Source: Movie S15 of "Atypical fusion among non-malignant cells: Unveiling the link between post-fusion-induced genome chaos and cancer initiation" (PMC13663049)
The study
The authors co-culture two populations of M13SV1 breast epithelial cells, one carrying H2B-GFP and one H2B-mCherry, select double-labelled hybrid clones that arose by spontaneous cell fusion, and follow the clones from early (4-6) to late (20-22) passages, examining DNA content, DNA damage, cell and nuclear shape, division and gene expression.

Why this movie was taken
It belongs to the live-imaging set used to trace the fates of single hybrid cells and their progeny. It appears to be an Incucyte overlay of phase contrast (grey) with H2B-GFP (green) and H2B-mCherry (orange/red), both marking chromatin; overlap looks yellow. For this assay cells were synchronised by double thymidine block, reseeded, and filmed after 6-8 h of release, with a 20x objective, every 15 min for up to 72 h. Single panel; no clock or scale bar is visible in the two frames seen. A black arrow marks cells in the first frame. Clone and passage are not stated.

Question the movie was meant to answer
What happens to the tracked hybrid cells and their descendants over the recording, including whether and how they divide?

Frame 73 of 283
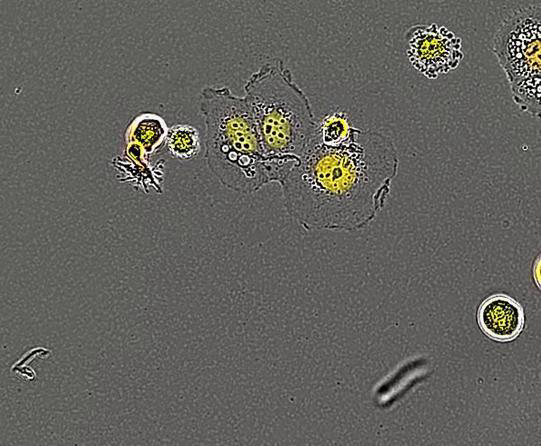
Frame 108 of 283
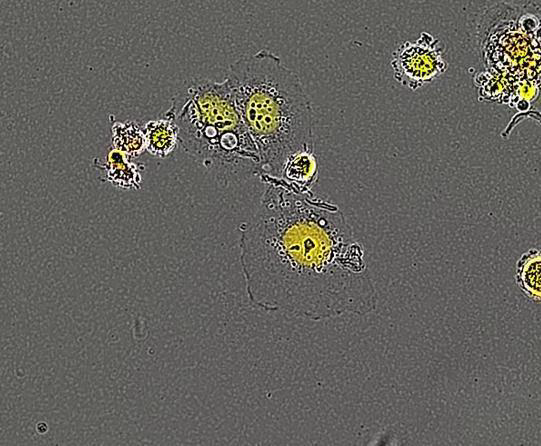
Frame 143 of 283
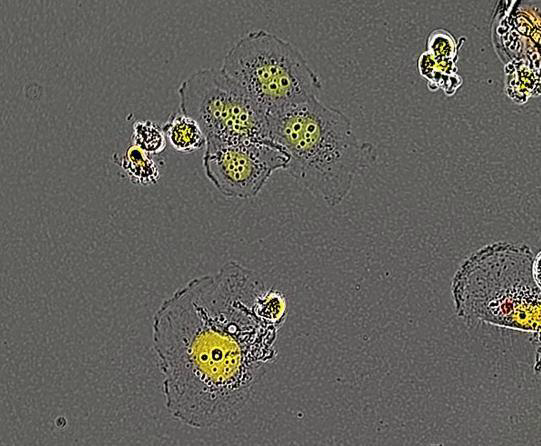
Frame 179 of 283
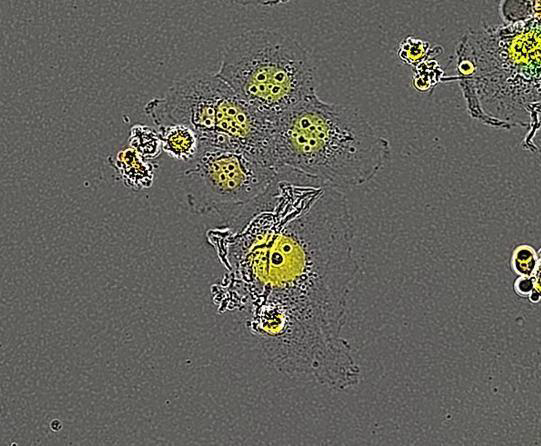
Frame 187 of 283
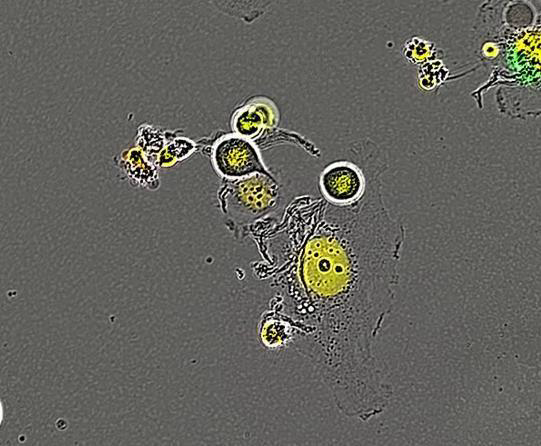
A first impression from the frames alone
H2B-mCherry/H2B-GFP balance drifts within single interphase cells, without division. Seen: the lower founder's daughters and the giant start with a more H2B-mCherry-weighted balance (about frames 37-57) and shift toward H2B-GFP by frames 65-97 without dividing. Later the fourth granddaughter shifts back toward H2B-mCherry between about frames 145 and 203, in one interphase, while the giant and her H2B-GFP-richer cousins do not. Inference: missegregation of transgene-bearing chromosomes can change the balance only at mitosis, although later protein turnover would reveal it gradually. The opposite drifts therefore favour changing expression or turnover of one reporter, or delayed read-out of an earlier loss. The early common shift could also be recovery from the synchronisation or a display or bleaching effect. The later, cell-specific shift is harder to explain that way. It matters because colour balance could be mistaken for genome content in these clones.

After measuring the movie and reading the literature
Hybrid cell colour balance drifts without division
In two films of hybrid cells carrying a green and a red chromatin tag, the colour balance of some single nuclei shifted slowly between divisions, in opposite directions in different cells, so colour alone does not report genome content; the cause was not tested.

These hybrids carry two chromatin tags made from separately integrated transgenes. Can their balance change in a cell that is not dividing? It can, in the cells measured here. Why is untested: raw channels, FISH and RNA are not available.

Early on, the lower founder's daughters go from red/green 1.21 to 0.99 and the giant greens too. Green is gained faster; red is not lost. Two unrelated objects shift the same way by about 5%, so part of this is field-wide. It is not a general rule: S7's arrowed cell moves red-ward early.

The later shift is cell-specific. The fourth granddaughter goes from 0.98 to 1.20 within one interphase. Her sister goes from 0.92 to 1.03. Both cousins and the giant move the other way in the same frames. That is 2 of 4 granddaughters, but one family event. A lamp, bleaching or display change cannot alone produce opposite trends in nuclei of similar brightness; debris spill and clipped pixels do not account for the fourth granddaughter.

S7, one of three distinct other movies, shows a stronger case: one cell goes from 1.35 to 3.01 as mCherry more than doubles while GFP stays flat, and a neighbour does the reverse by gaining GFP.

The first reader argued that interphase drift favours expression change over chromosome loss. This is only partly supported. H2B is long-lived (established knowledge), so a gene lost at mitosis would itself appear as slow dilution; S7's red cell looks like that. The fourth granddaughter is also slightly redder near birth, ratios step across division in all four granddaughters, and she accumulates both tags slowly, not GFP alone. In favour of expression change, the sisters drift alike, the bias grows late, and the cell that by position is one of her daughters reads 1.20 at frame 241 but 1.03 at frame 281. That last point rests on two frames. I put unequal expression at 60% and dosage loss at 25%.

The paper does not report colour balance in the text read; the images of Fig. 3b could not be opened. Single-cell fluctuation of reporters is well known, so this is a new instance of a known kind, with a practical caution: hue is not a karyotype. Incidentally, the S15 file is pixel-identical to S6, and S16 to S7, and the S15 legend does not describe this movie.

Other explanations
1. Delayed read-out of transgene dosage change at the previous mitosis, about 25% (not excluded, and as good as expression change for S7's red cell). For: mother's long rounding at 111-117, small side nucleus beside gd3, 40-60% aberrant outcomes in these clones, gd4 redder near birth. Against: concordant sisters, late strengthening, apparent reversal in one presumed gd4 daughter.
2. Lamp, display or bleaching drift: cannot alone explain opposite trends of cells of similar brightness in the same frames; open for the early shift.
3. Overlay saturation or nonlinearity: giant has 1-5% R=255 and 7-15% B=0 pixels; excluding clipped pixels leaves gd4 1.02-1.06 and gd1 0.88-0.90. Blue falls in bright nuclei, so intensity is uncalibrated and totals are only relative.
4. Debris spill: gd4's ring is about 0 in R and about -2.5 in G without a matching trend; rejected for gd4. gd3's ring R rises 1.3 to 2.4, but its subtracted ratio still rises 0.88 to 0.98.
5. Tracking swap: gd4 and cousins look continuous in montage. In S7 the red cell was tracked backwards and its true sister was not followed.
6. Selective protein turnover: neither total falls in gd4; not needed, not excluded.

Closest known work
Nearest opened: PMC4547851 (part read): time-lapse of single-allele luciferase reporters in mouse fibroblasts, showing bursts and silent intervals. Same: reporter output varies in single cells without division. Differs: short-lived reporter, no hybrids, no two-colour H2B. Left as new: only that slow two-colour H2B balance drifts in opposite directions in fusion-hybrid cells over 10-20 h.
PMC5479053 (passages): modelling of Nanog reporters; noise and reporter/protein mismatch limit accuracy. Same caution, different system.
Abstract only: PMC6345792 (noise in lineage trees, two-colour statistics); PMC1175082 (hCMV transgene silencing); PMC2636893 (ploidy reduction in fusion-derived hepatocytes, the dosage rival); PMC6406489 (double-fluorescent MSC/breast cancer hybrids).

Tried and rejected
Lamp/display drift, debris spill, clipping and protein loss as sole causes of the late shift. Pooled field-wide ratios are confounded by debris and incoming cells. S7 red cell's sister: track failed; the cell first taken for it is an incomer. S7 bottom-pair tracks merged, not used. 'Round debris' and 'left cluster' tracks merged; the dying founder daughter and giant coincide at 17-24. gd4's and gd3's daughters were identified by position, not tracked. My first claim that the shift is a lasting property of a branch was withdrawn after the frame 281 reading.

